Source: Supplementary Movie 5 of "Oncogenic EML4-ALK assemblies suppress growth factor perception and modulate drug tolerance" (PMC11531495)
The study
The authors use optogenetics and live imaging to test how EML4-ALK, and drugs that block it, affect growth factor receptor and ERK signalling in cultured human cells.

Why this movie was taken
It belongs to a series following ERK activity and cell death in single cells during ALK inhibition. STE-1 lung cancer cells, which carry EML4-ALK variant 1, receive the ALK inhibitor crizotinib (1 µM) when imaging begins. Left: crizotinib alone. Right: crizotinib plus the pan-caspase inhibitor z-VAD (50 nM), added 2 hours before imaging. Caspases are the proteases that carry out apoptosis. Top row: ErkKTR, a fluorescent reporter that leaves the nucleus when ERK is active, so a nucleus darker than its cytoplasm means high ERK activity and a brighter one means low activity. Bottom row: the same fields, with nuclei labelled by H2B-iRFP. Frames are 5 min apart; the clock (h:min) runs from 00:00 to 06:55. The scale bar length is not stated.

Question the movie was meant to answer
How do ERK activity and cell survival in crizotinib-treated cells compare with and without caspase inhibition?

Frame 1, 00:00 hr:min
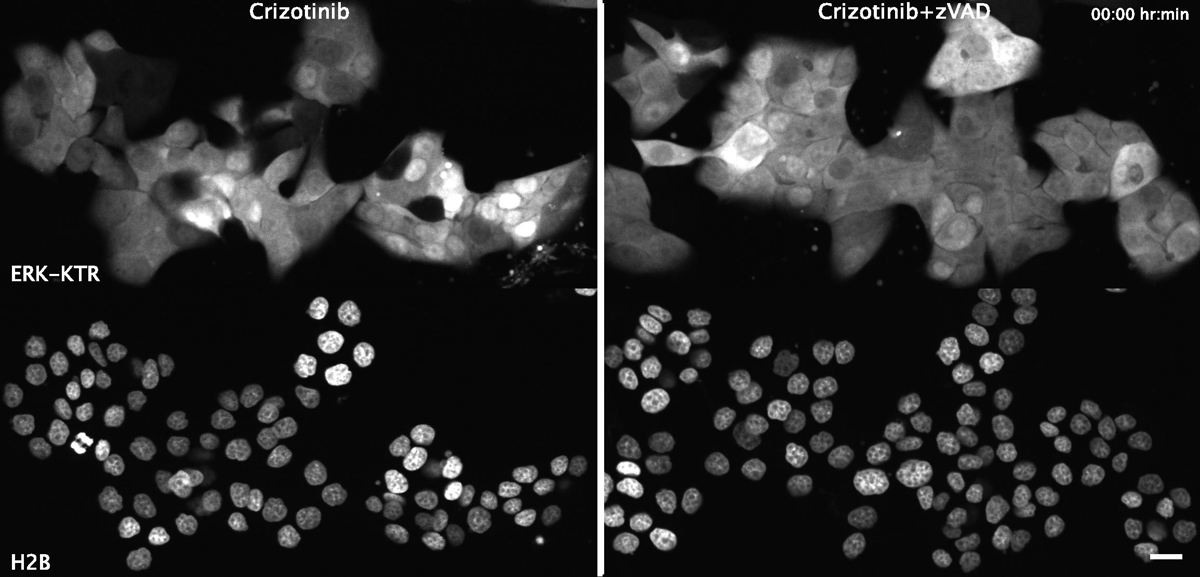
STE-1 cells grow as cohesive epithelial islands, driven by EML4-ALK. In other work, the EML4 portion of this fusion oligomerizes it, so the ALK kinase is active without ligand, gathers adaptors such as GRB2 into cytoplasmic condensates, and drives RAS-RAF-MEK-ERK signalling. The fusion also ties up adaptors that receptors such as EGFR need. Crizotinib should therefore shut off the oncogenic ERK drive, but may leave receptors freer to respond to growth factors. Dying epithelial cells can trigger ERK pulses in neighbours, in some systems through caspase-dependent release of EGFR ligands. Comparing crizotinib with and without z-VAD asks whether apoptosis shapes both survival and any returning ERK activity.

At time zero, ERK activity varies from cell to cell in both fields. Some nuclei exclude ErkKTR, indicating active ERK, many hold about as much as their cytoplasm, and several in one crizotinib-only island are strongly filled, indicating low activity. Because drug was added as imaging began, this may be pre-existing variation or a very early response. Both populations look largely viable, with mostly smooth, textured H2B nuclei. One crizotinib-only cell has condensed, paired chromatin masses, most likely a division in anaphase rather than apoptosis, so some cells are still cycling.

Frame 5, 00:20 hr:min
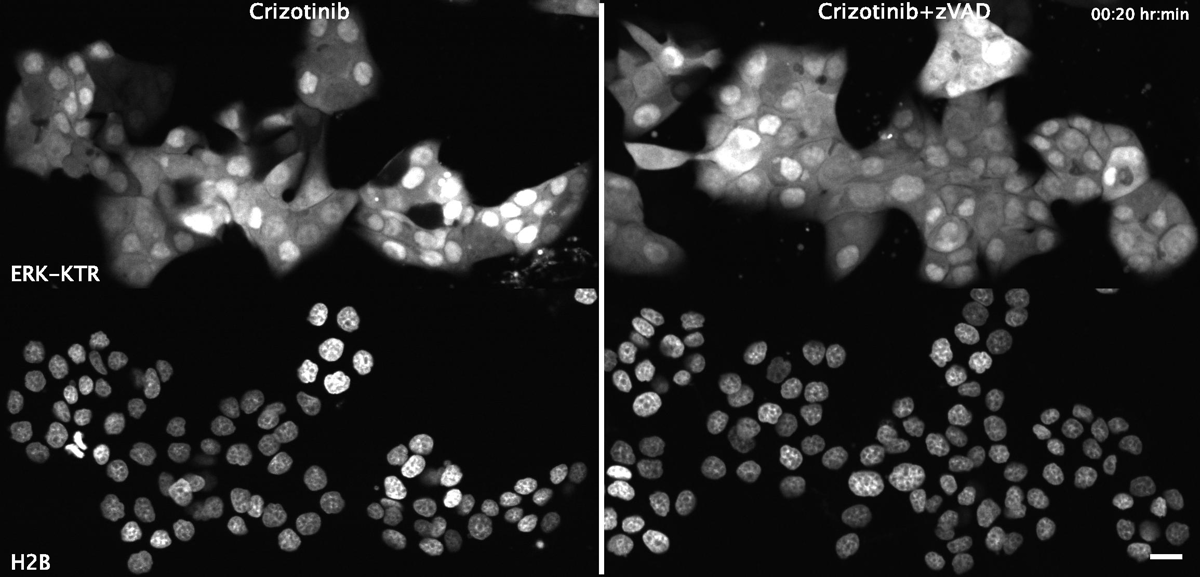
Crizotinib is shutting down ERK signalling across both populations within 20 minutes. Nuclei that matched or were darker than their cytoplasm at time zero have progressively filled with ErkKTR. The shift is already visible in some cells at 5 minutes and spreads through most of each island, though cells differ in speed and a few still show little nuclear enrichment. With ALK blocked, adaptor-driven RAS activation probably stops, and RAS-GTP hydrolysis and phosphatases quickly clear the active MEK and ERK. The reporter is then dephosphorylated and imported, so this loss needs no new gene expression.

z-VAD-treated cells respond much the same way, as expected if this fast switch-off does not depend on caspases. H2B nuclei remain intact in both fields, with no clear new apoptotic fragmentation, so ERK inactivation precedes any visible death. The dividing crizotinib-only cell now holds two compact, bar-like chromatin masses, supporting late mitosis, which ERK loss has not visibly stopped.

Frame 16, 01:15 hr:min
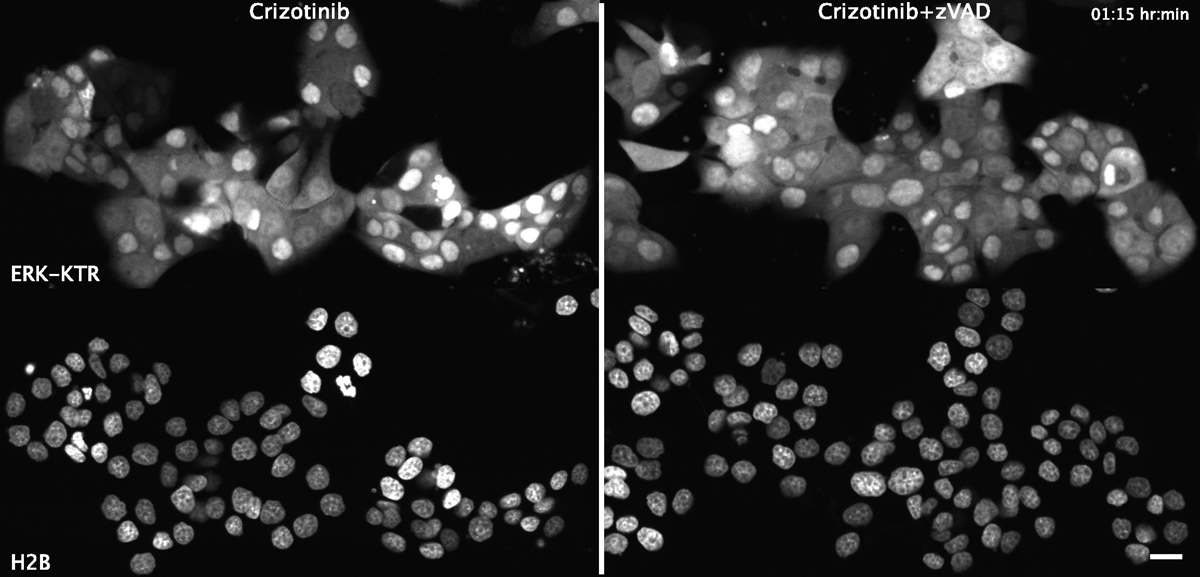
ERK stays suppressed in most cells an hour after ALK block, but some crizotinib-only cells are now beginning to die. In the left-hand island, one nucleus brightens and shrinks to a tiny dense body between about 00:50 and 01:15, and another becomes compact and irregular from about 01:05 as its cell turns granular, consistent with apoptotic chromatin condensation. A nucleus beside them dips in ErkKTR at about 01:05 and partly refills by 01:15, a first hint of local ERK reactivation; most other neighbours stay reporter-rich. The timing fits a signal from the dying cells but does not prove it.

Mitosis continues without the ALK-driven signal. The earlier paired chromatin masses have become two daughter nuclei, broadening about 1.5-fold in total and importing ErkKTR, which requires re-formed nuclear envelopes. In the upper crizotinib-only island, a nucleus condenses from about 00:40 into lumpy chromatin as its cell rounds, probably in mitosis. With z-VAD, a strongly expressing cell rounds by 01:15 and its nuclear ErkKTR boundary disappears; bar-like chromatin nearby suggests mitosis there too, and no clear fragmentation appears in that field.

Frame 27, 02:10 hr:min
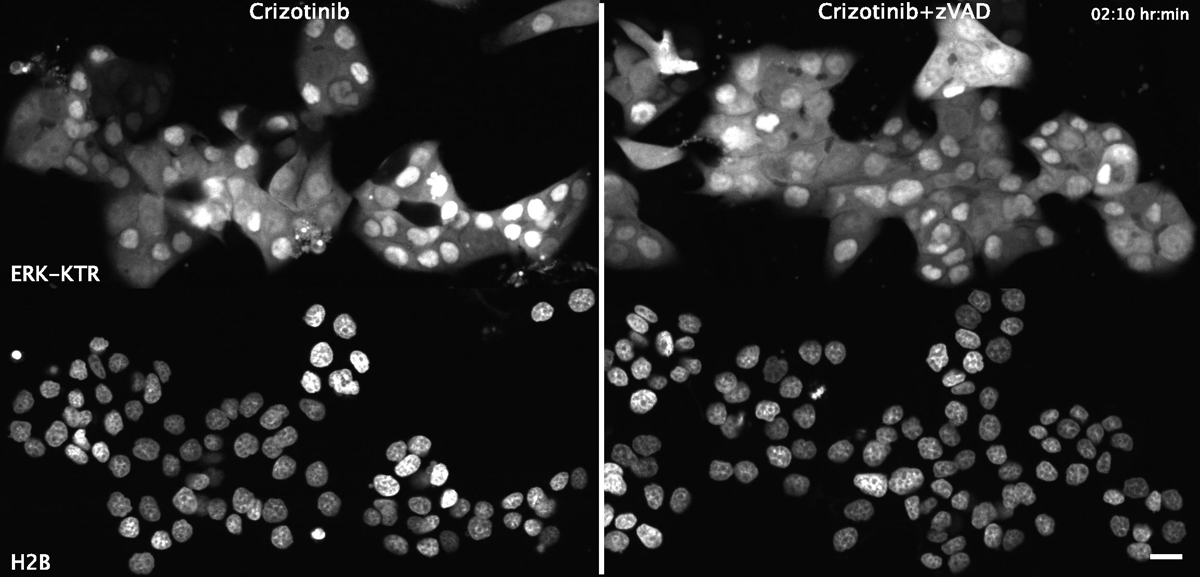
Apoptosis is now running to completion in the crizotinib-only population, and brief local ERK pulses appear in both treatments. In the left-hand island, several surviving nuclei lose ErkKTR at 01:20-01:25, as the granular cell beside them collapses and a third nucleus there condenses and breaks up; most refill over the next 10-40 minutes. At the edge of the central island, a cell still intact at 01:35 is contracted and granular by 01:50, blebs, and by 02:10 is a cluster of blebs around a tiny dense nucleus. That speed fits executioner caspases. Its neighbour keeps nuclear ErkKTR, so responses are selective.

The z-VAD field shows no comparable fragmentation, but one bright upper-left cell contracts at 01:15-01:30 while its nucleus becomes irregular, possibly an early death. An adjacent dim cell's nucleus empties at 01:20 and has refilled by 02:05, so a pulse can occur with the inhibitor present. Elsewhere in that field, a nucleus condenses from about 01:35 into a plate-like bar, consistent with metaphase.

The lumpy mitotic nucleus in the upper crizotinib-only island re-forms as one lobed nucleus rather than two separated daughters, suggesting failed division.

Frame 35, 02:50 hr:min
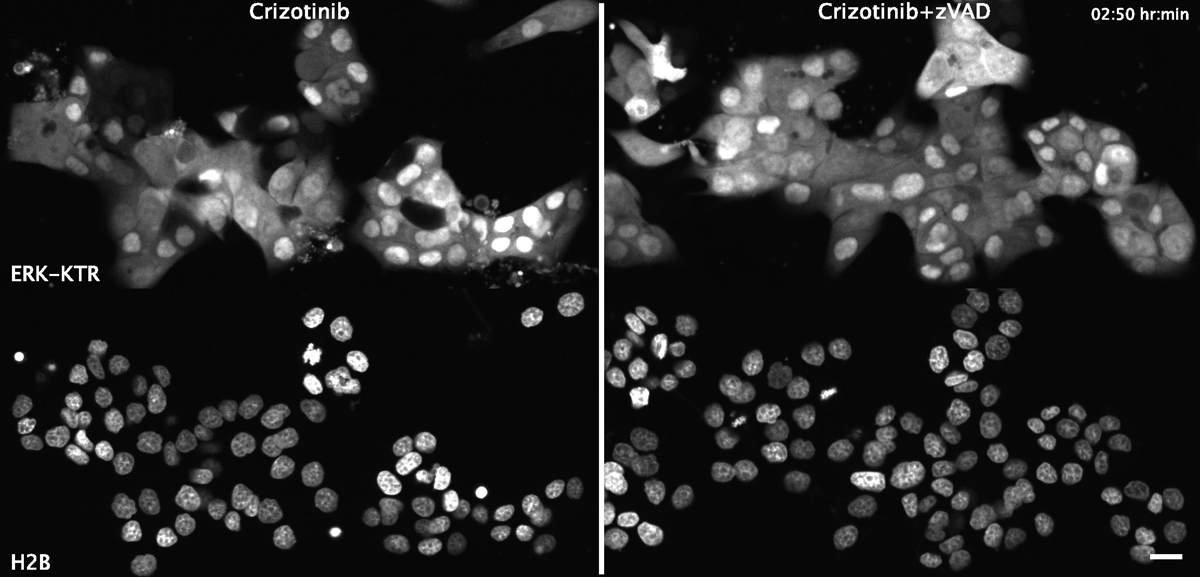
Apoptotic crizotinib-only cells continue to be accompanied by ERK pulses in their neighbours. In the right-hand island, the cell bridging the two lobes looks intact at 02:15, is blebbing by 02:25, and has collapsed to a tiny dense nucleus by about 02:45. A neighbour's nucleus empties of ErkKTR at 02:25-02:30 and refills by about 02:40. In the central island's upper edge, at least two nuclei become strongly ErkKTR-poor at 02:30-02:35 beside a blebbing cell whose chromatin collapses, and another nucleus farther along follows by 02:45. Such brief, local pulses fit shed EGFR ligands; in MCF10A epithelium, apoptotic cells trigger ERK waves through MMPs and EGFR (PMC11308913). Neither ligand nor receptor is visible here, and other neighbours keep ErkKTR-rich nuclei.

z-VAD-treated cells show less blebbing, but they pulse too. In the upper-left group, one very bright nucleus becomes compact from about 02:10 as its cell contracts, more like early death than mitosis because no separate chromosomes appear. Two adjacent nuclei empty at 02:15-02:20 and refill soon after. Two bar-like metaphase plates persist without separating.

A crizotinib-only cell in the upper island condenses its chromatin by 02:45, probably entering mitosis; its diffuse ErkKTR may reflect nuclear-envelope breakdown, not ERK activation.

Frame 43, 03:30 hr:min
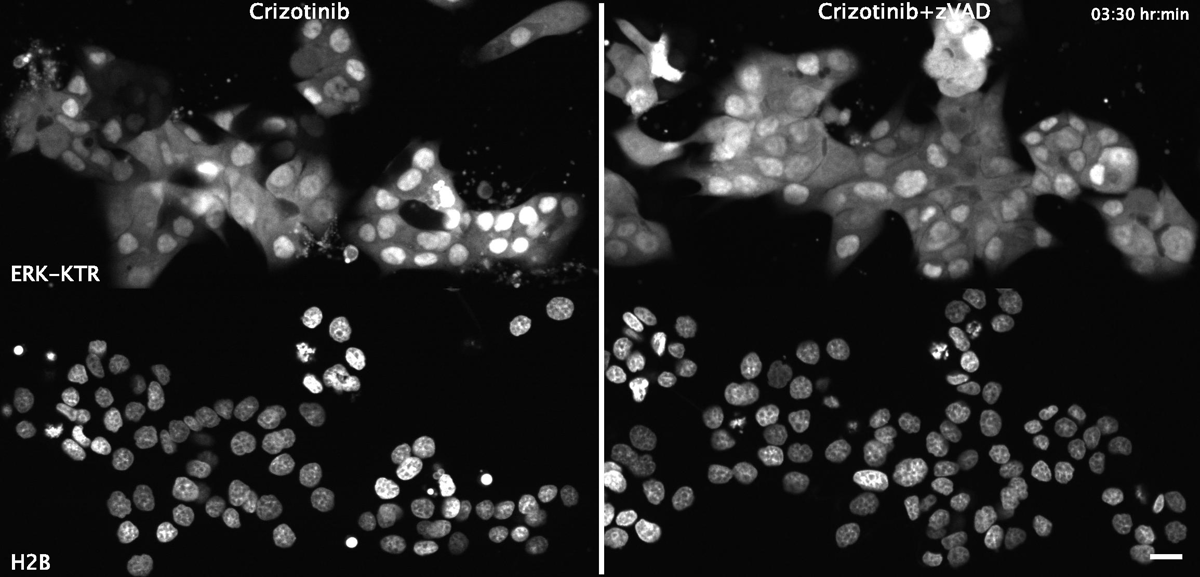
ERK pulses now spread through more of the z-VAD field. In the upper-left group, a cell that had held a metaphase plate for about an hour contracts from about 03:05, pulls away and is reduced to debris by 03:25 as its chromatin shrinks, suggesting death during stalled mitosis. Adjacent cells empty their nuclei of ErkKTR at 03:15-03:25 and partly refill by 03:30, which fits a signal from the dying cell. Residual caspase activity at this low z-VAD dose, or a caspase-independent release, could explain it. Nuclei in the main sheet and the right-hand cluster pulse earlier, around 02:55-03:10, without an obvious death beside them, and nuclei below the contracting upper group empty at 03:20.

In that upper z-VAD group, two nuclei become granular, then condense into irregular clumps as bright cells round up, probably entering mitosis.

Crizotinib-only cells keep dying: one beside the gap in the right-hand island breaks into bright blebs with small dense chromatin bodies. Mitosis there is uneven. A left-island nucleus condenses from about 03:05 as its cell rounds up, while the lumpy nucleus in the upper island still forms no plate after 45 minutes, suggesting delay.

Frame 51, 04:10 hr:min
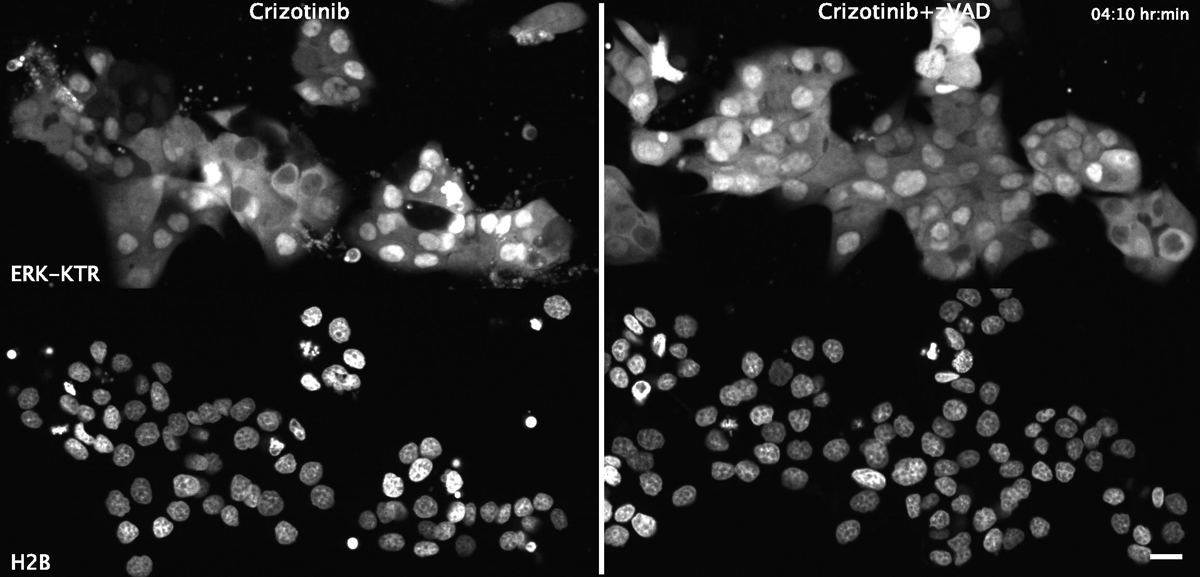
ERK reactivation is becoming collective: groups of adjoining cells respond together in both treatments. In the right-hand crizotinib-only island, nuclei near the outer end lose ErkKTR by 03:55, as blebs gather along its lower edge. Lower nuclei begin to regain reporter by 04:10 while cells at the tip still exclude it, so each pulse is brief and staggered, as a locally spreading ligand could produce. In the central island, a nucleus condenses at 04:00-04:05 and a second by 04:10, and neighbouring nuclei empty at 04:05, again pairing deaths with a pulse.

Other deaths bring little visible response. In the left-hand island, one cell contracts from 03:45 and its nucleus collapses, and another nucleus breaks up at 03:55-04:10. In the isolated pair, one nucleus compacts by 03:45 and shrinks to a dense body, while its partner's stays intact.

With z-VAD, one right-hand cluster pulses around 03:55 and largely recovers; the outermost cluster and the left-edge cells follow by 04:05-04:10. No new fragmentation appears beside them, so those pulses may not need a local apoptotic death, though a source could lie out of view.

A left-island crizotinib-only cell holds an aligned metaphase plate, whereas the upper-island mitotic cell still forms none.

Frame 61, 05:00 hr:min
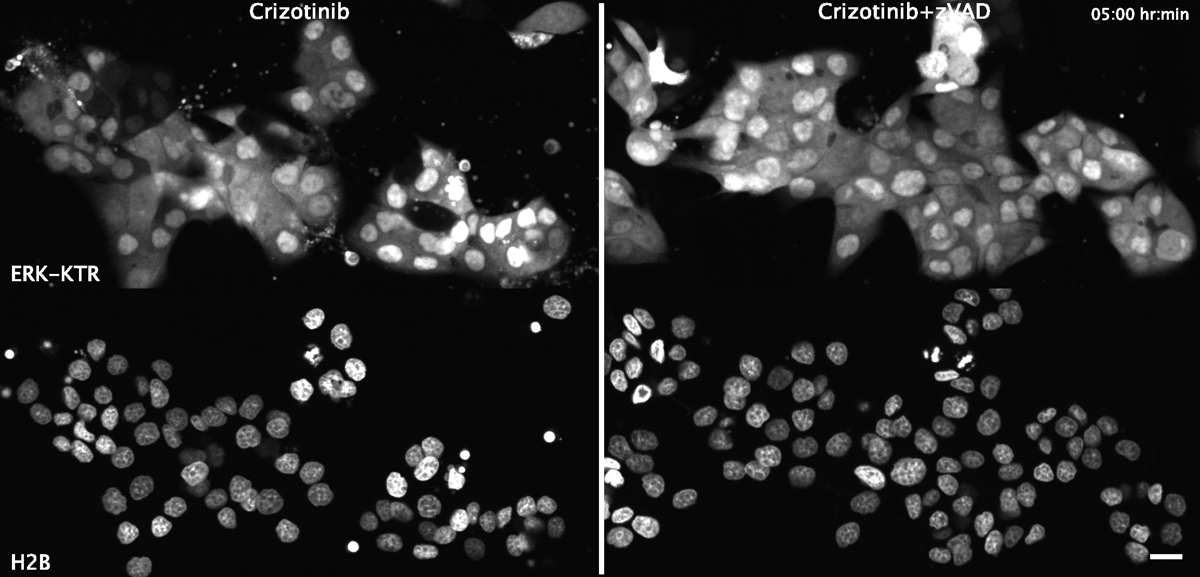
Most ERK pulses are now shutting off, so the reactivated cells have not escaped the drug. In the central crizotinib-only island, nuclei that excluded ErkKTR at 04:10 become diffuse by 04:25-04:35 and mostly reporter-rich by 05:00. The right-hand island tip and, with z-VAD, the outermost and left-edge clusters recover similarly, although a few z-VAD nuclei in the main sheet and upper-left group still pulse at 04:20-04:35. This suits a transient receptor signal that fades as ligand is cleared or feedback acts, while ALK stays blocked.

The two condensed nuclei in the central island break into fragments and disappear by about 05:00, confirming those deaths. As the nearer cell blebs, one lower cell of the upper island, across a narrow gap, empties its nucleus at about 04:15 and later refills it, so a signal may cross open medium.

A left-island crizotinib-only cell divides: its plate separates by 04:20 and the daughters decondense by 05:00. The delayed upper-island cell instead forms a central bar by 04:40 with chromatin clumps on both sides, probably unaligned chromosomes, and does not separate.

With z-VAD, a small granular chromatin remnant already beside the gap looks round and dense amid blebs by 04:45, so protection is incomplete.

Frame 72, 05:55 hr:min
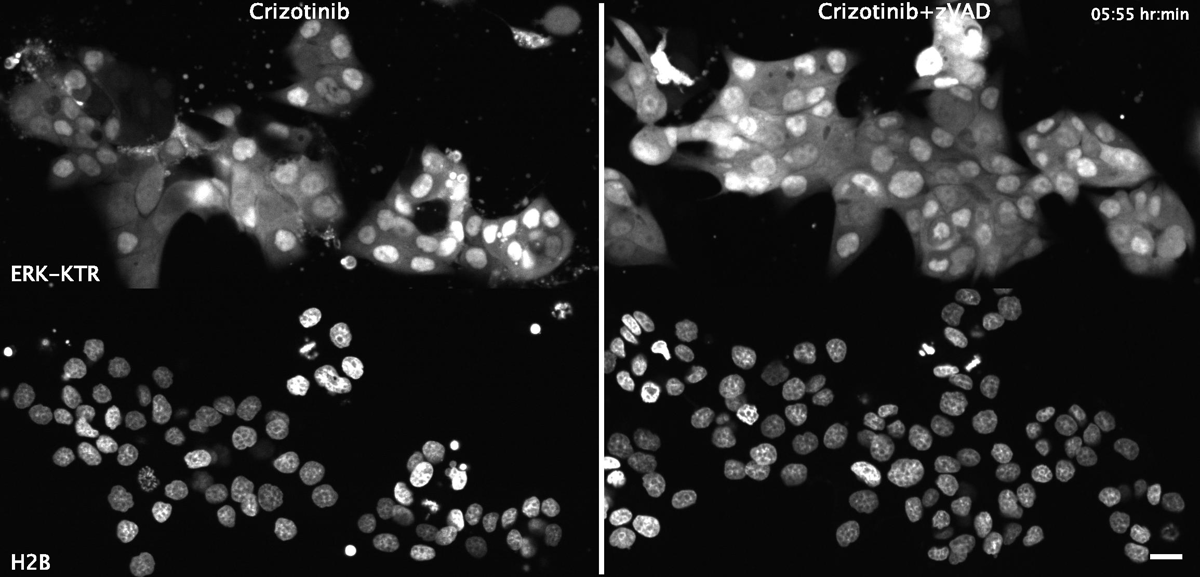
ERK pulses again in both treatments, then shuts off within about 10 to 30 minutes. In the central crizotinib-only island, several nuclei in the lower lobe exclude ErkKTR from 05:25 to about 05:40 as granular, blebbing material appears at the junction above them; the exclusion largely fades by 05:55. With z-VAD, a cluster in the upper-left group empties its nuclei at 05:40-05:45 and mostly refills them within ten minutes. It lies near the earlier bleb cluster, but no fresh fragmentation clearly precedes it, so its source remains uncertain.

Cells also still enter mitosis, probably because cells already committed need little ERK drive. Crizotinib-only nuclei in the central and right-hand islands condense, the latter into a bar, and the isolated pair's survivor rounds with clumped chromatin. The upper z-VAD cell aligns a clear plate.

One bright left-side z-VAD cell has a shrunken, irregular nucleus without fragmenting, possibly slower, incomplete death under caspase inhibition.

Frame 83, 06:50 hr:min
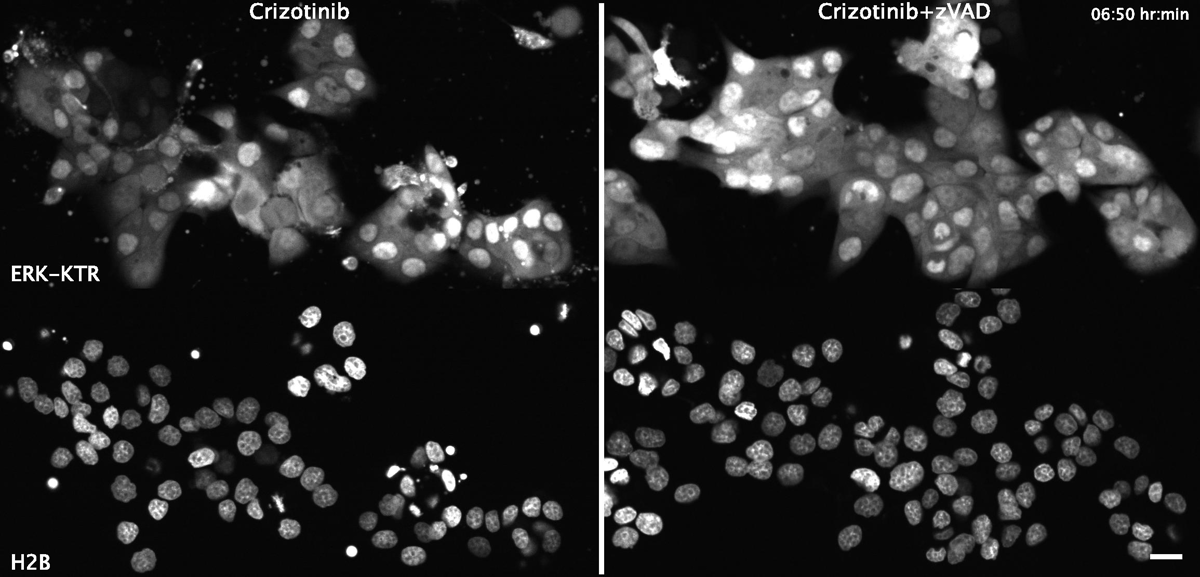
Crizotinib-only cells continue to die by apoptosis, and a nearby death again coincides with brief ERK reactivation. In the right-hand island, a cell above the gap becomes granular and blebs by 06:10-06:15, then fragments by 06:40-06:50 amid dense chromatin bodies. Nuclei around the gap lose ErkKTR between 06:05 and 06:20, the first as the cell is only starting to change, and a lower one refills by 06:30. A locally released receptor ligand remains a plausible link. New dense chromatin bodies also appear around the central and left islands by 06:40.

z-VAD reduces visible fragmentation but does not abolish death: the bright rounded cell in the upper group, whose chromatin had stayed condensed for about three hours, turns ragged and granular from 06:30, suggesting death after prolonged mitotic arrest. A second cell, in the upper-left group, with a compact nucleus, becomes vacuolated and ragged over the same period.

Mitosis remains possible under ALK block. The z-VAD metaphase plate gives way to two close chromatin masses, probably daughters, and the isolated crizotinib-only survivor aligns a bar. The delayed upper crizotinib-only cell's chromatin clumps and dims without visible daughters, perhaps partly by leaving focus, so its fate is unresolved.

